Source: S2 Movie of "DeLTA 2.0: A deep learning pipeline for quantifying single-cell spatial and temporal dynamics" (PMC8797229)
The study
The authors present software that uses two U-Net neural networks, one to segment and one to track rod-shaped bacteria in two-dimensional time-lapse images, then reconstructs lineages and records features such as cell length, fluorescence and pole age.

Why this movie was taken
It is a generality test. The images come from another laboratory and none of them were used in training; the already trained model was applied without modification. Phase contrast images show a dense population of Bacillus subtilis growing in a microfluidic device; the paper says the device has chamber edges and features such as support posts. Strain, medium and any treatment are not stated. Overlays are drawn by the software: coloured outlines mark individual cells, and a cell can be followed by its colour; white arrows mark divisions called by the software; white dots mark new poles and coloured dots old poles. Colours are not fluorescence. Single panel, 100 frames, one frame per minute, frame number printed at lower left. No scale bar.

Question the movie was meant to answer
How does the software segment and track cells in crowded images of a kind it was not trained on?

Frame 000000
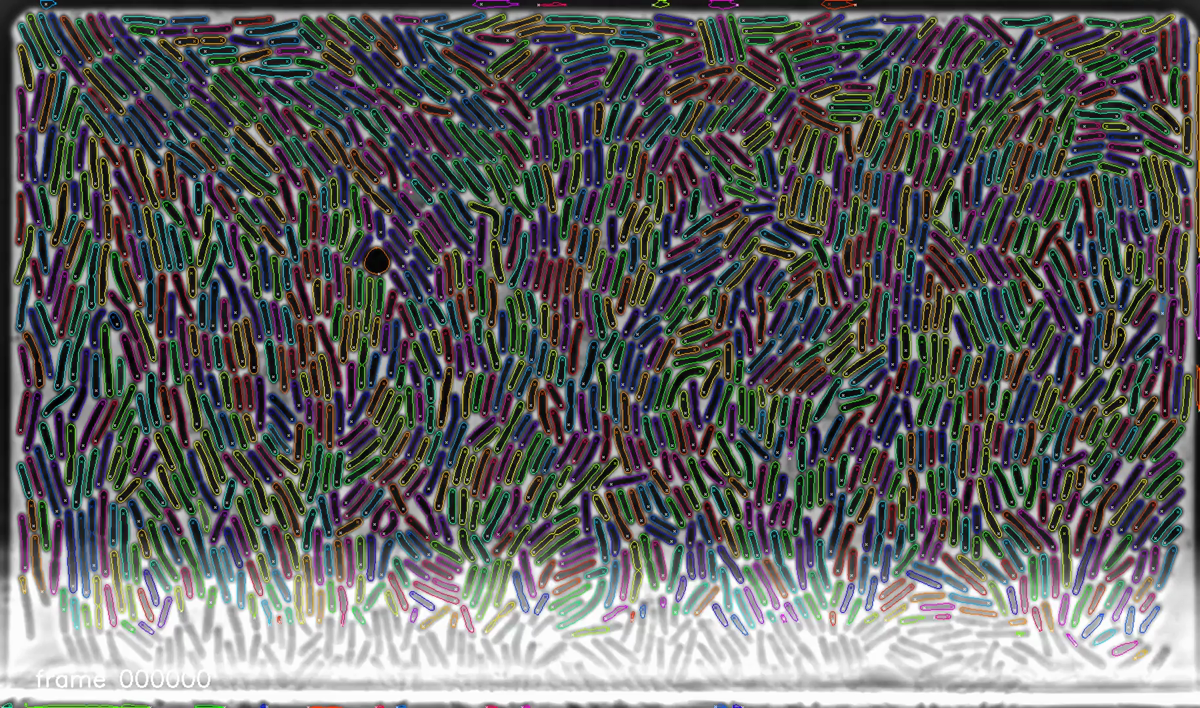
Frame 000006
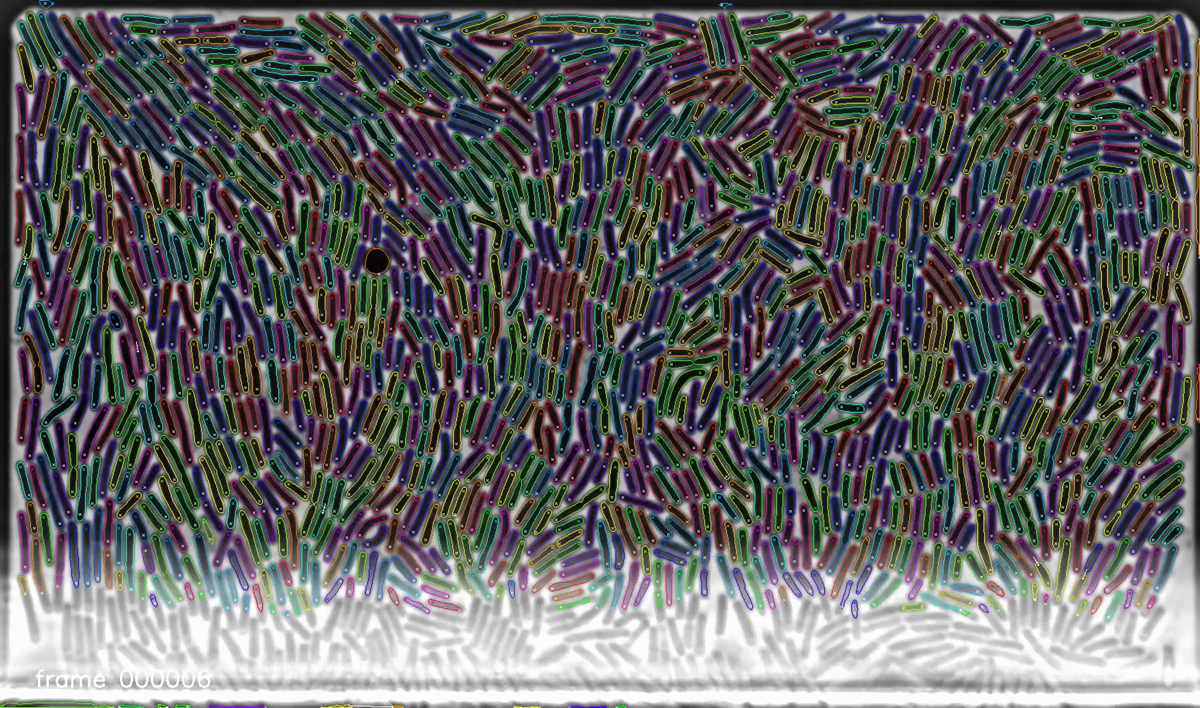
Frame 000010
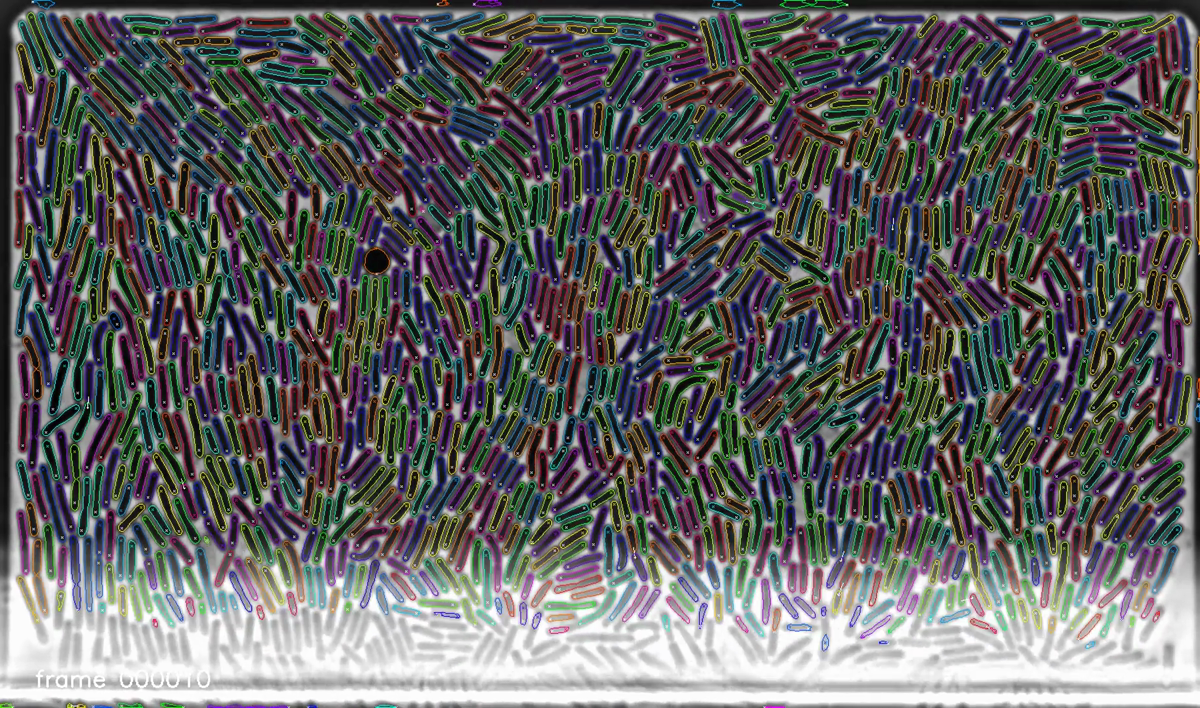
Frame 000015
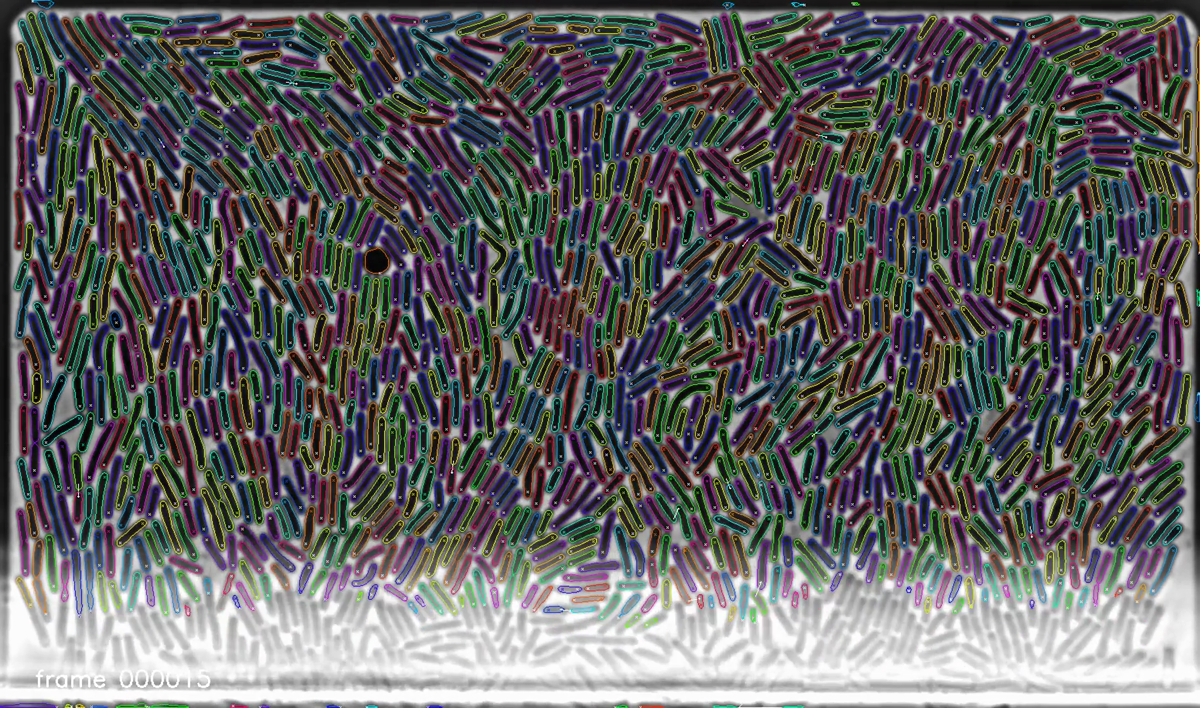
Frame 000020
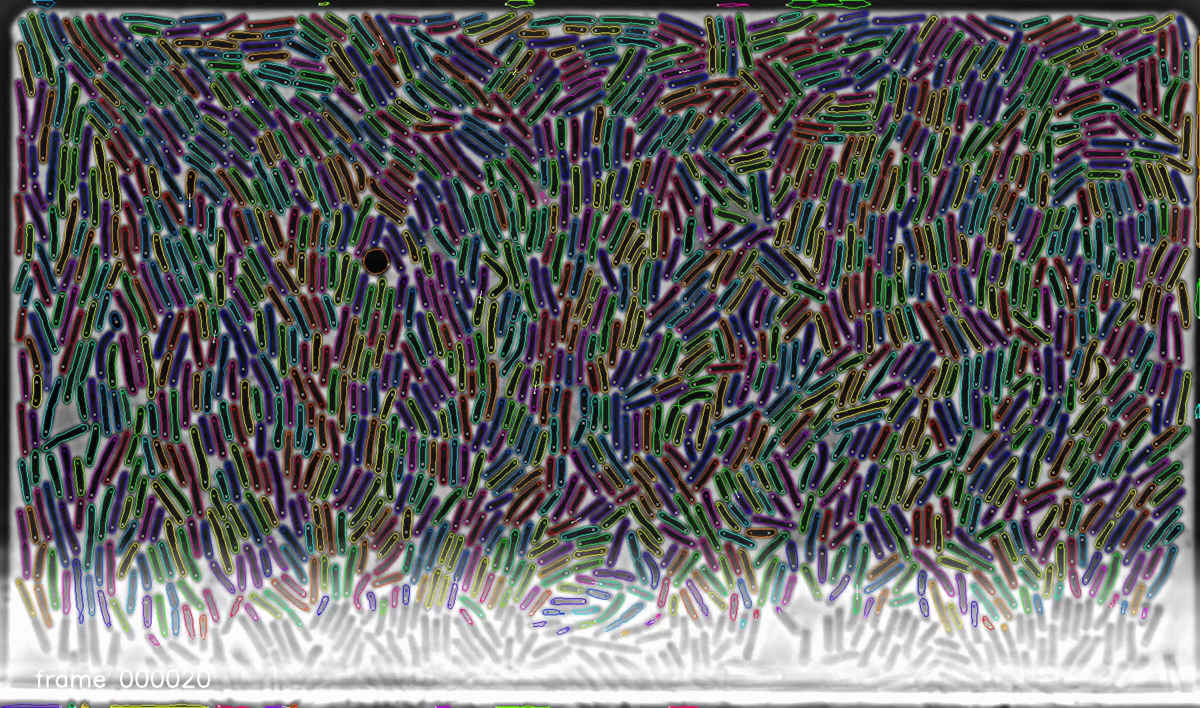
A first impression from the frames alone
Edge releases cells in bursts although the growth behind it is steady. Seen: edge rods pack, lean or stand side by side, then loosen, open bays and repack (surge at clock 10-11, bay at 18, void and bay at 38-39, lean at 51-54 and collapse by 56, loosening at 71-72 and 80, bays from 95). Different stretches loosen at different times, while the deep sheet keeps creeping. Inference: rods brace one another as grains do at a hopper mouth, so steady elongation is stored and released in slips. The lean before the clock 56 collapse may be a visible precursor. Uneven washout by medium flow is the main alternative.

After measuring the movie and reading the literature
Edge bacteria move unevenly; bursts not established
In one movie of bacteria growing out of an open-sided chamber, motion at the edge is more uneven than deeper in and loses its pattern in small local groups, but skipped minutes and shifting contrast coincide with several apparent bursts, and stored growth released in slips is not supported.

What could not be tested comes first: medium flow, true departures, and repetition. No call remained for a deep control of the clustering, and the companion movie has no outlet. All statements concern one movie.

The sheet is a crowded layer of growing rods, open on one side. The first reader saw the edge loosen in bursts and proposed that rods brace and slip.

The firmest result is about time. In 11 of 11 cases the ninth step shows about double motion deep in the sheet, while the other 88 steps do not. A skipped minute is the natural reading, since the printed count is continuous. Four of the reader's seven times contain such a step. Image contrast near the outlet also shifts on 30 of 99 steps and changes where outlines stop. Whether this is optical or real packing is unresolved: a cell-free wall did not follow it.

A modest effect remains. Cells at the edge move less evenly than deep ones (SD 3.0-4.0 against 2.1-2.8). Patches lose their pattern together more often than chance at 3 of 7 distances, up to 90 px; the shortest involves overlapping windows. This is consistent with small groups of rods shifting or leaving, but departures were not counted. Two of the reader's times, clock 80 and 10-11, do hold the fastest edge-wide steps after correction, and edge-wide variation is marginally above chance. So the observation is partly right.

The mechanism is not supported. Slow patches stay slow at 5 of 5 time horizons, where storage and release would predict speeding up. Packing and tilt do not predict loss; tilt predicts speed in the opposite sense. Against my reading, edge motion wanders relative to the interior more than chance, weak local order slightly predicts loss, and the control for detecting small precursors was weak.

One of the 8 strongest surges narrowly exceeds its null, which is lenient. It coincides with clearing of dark, possibly out-of-focus material at the mouth. But the deep rows sped up in the same step, edge and interior were already fast two steps earlier, the second large clearing brought no surge, and 15 clearings gave no average rise. The plug idea is therefore a one-event coincidence.

The text and figures examined do not discuss release. Outflow of growing rods and intermittent buckling are known in simulation (PMC9653230); the providers' chamber is described in PMC8055654. Raw images with true times and known flow rates are needed.

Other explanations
1) Brace and slip with stored growth (first reader). For: local clustering; edge-minus-deep motion wanders 14.8 px (null 4.7-11.1), which could be storage, though slow drift is my inference; less aligned patches lose pattern slightly more (order-loss r=-0.106, p=0.038). Against: stalled patches stay slow at 5 of 5 horizons (persistence could mask rare slips); packing and tilt do not predict loss (r=0.035, p=0.30; r=-0.045, p=0.51); tilt predicts speed in the opposite sense (rods along the outflow are faster, r=-0.197, p=0.012); packing predicts speed weakly (r=0.095, p=0.038). Eight feature-outcome pairs were tested without correction. The positive control, same-step occupancy change against loss, was itself weak (r=-0.046, p=0.002), so a small precursor could be missed. Likelihood 0.12.

2) Skipped minutes, contrast changes and tracking error explain nearly all. For: 4 of 7 named times contain a double step; 30 of 99 steps have a contrast shift. Against: step 10, 11 and 80 speeds are single-interval; edge-wide contrast change would not stop clustering at 90 px; whole-cell losses at score 0.5 are 6.9% at the edge and 0.2% deep on single steps. Likelihood 0.25.

3) Medium flow stripping cells, or a plug at the mouth. For: step 10 coincides with the largest channel clearing; marginal edge-wide variation. Against: 15 clearings show no average speed rise; of the 8 strongest surges only step 10 shares step and place with a listed clearing; line darkness does not predict loss or speed (p=0.58, 0.42) and its same-step change does not track them (p=0.93, 0.09). Flow was not measured. Likelihood 0.08.

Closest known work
Nearest opened: PMC9653230 (in part), simulated growing rods leaving channels through outlets. Same: growth-driven outflow, stochastic buckling that breaks order. Differs: simulation of bulk stress and order; cells are deleted at the boundary, edge release is not analysed in the passages read. It cites Boyer 2011 (buckling) and Orozco-Fuentes & Boyer 2013 ('Order, intermittency, and pressure fluctuations in a system of proliferating rods'), neither opened, and the latter may cover intermittency directly. PMC8055654 (opened in part): the data providers' one-sided chamber, 100 x 60 x 0.83 um on a 22 um deep channel, about 1,477 B. subtilis cells; it concerns signalling range. That this is the same device is inferred. PMC5493932 and PMC6180060: abstracts only, alignment, not release. PMC5022770 and PMC2043044: unavailable. Left as new: only a measurement of local clustering of edge pattern loss in one movie.

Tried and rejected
Packing and tilt as predictors of loss: no effect. Release after a slow spell: opposite sign. Edge leading the interior in general: edge-mid correlation peaks at lag 0 (0.166), no clear lead. Channel clearing as a general trigger: none. Strict loss threshold 0.4 at y 610: no over-dispersion (Fano 1.02, p=0.32), unlike y 632 (1.63). Phase-correlation drift estimate on the post gave unusable values; drift was judged by eye only. Shape filters kept only 1,048 edge and 486 control cell matches over 99 steps.

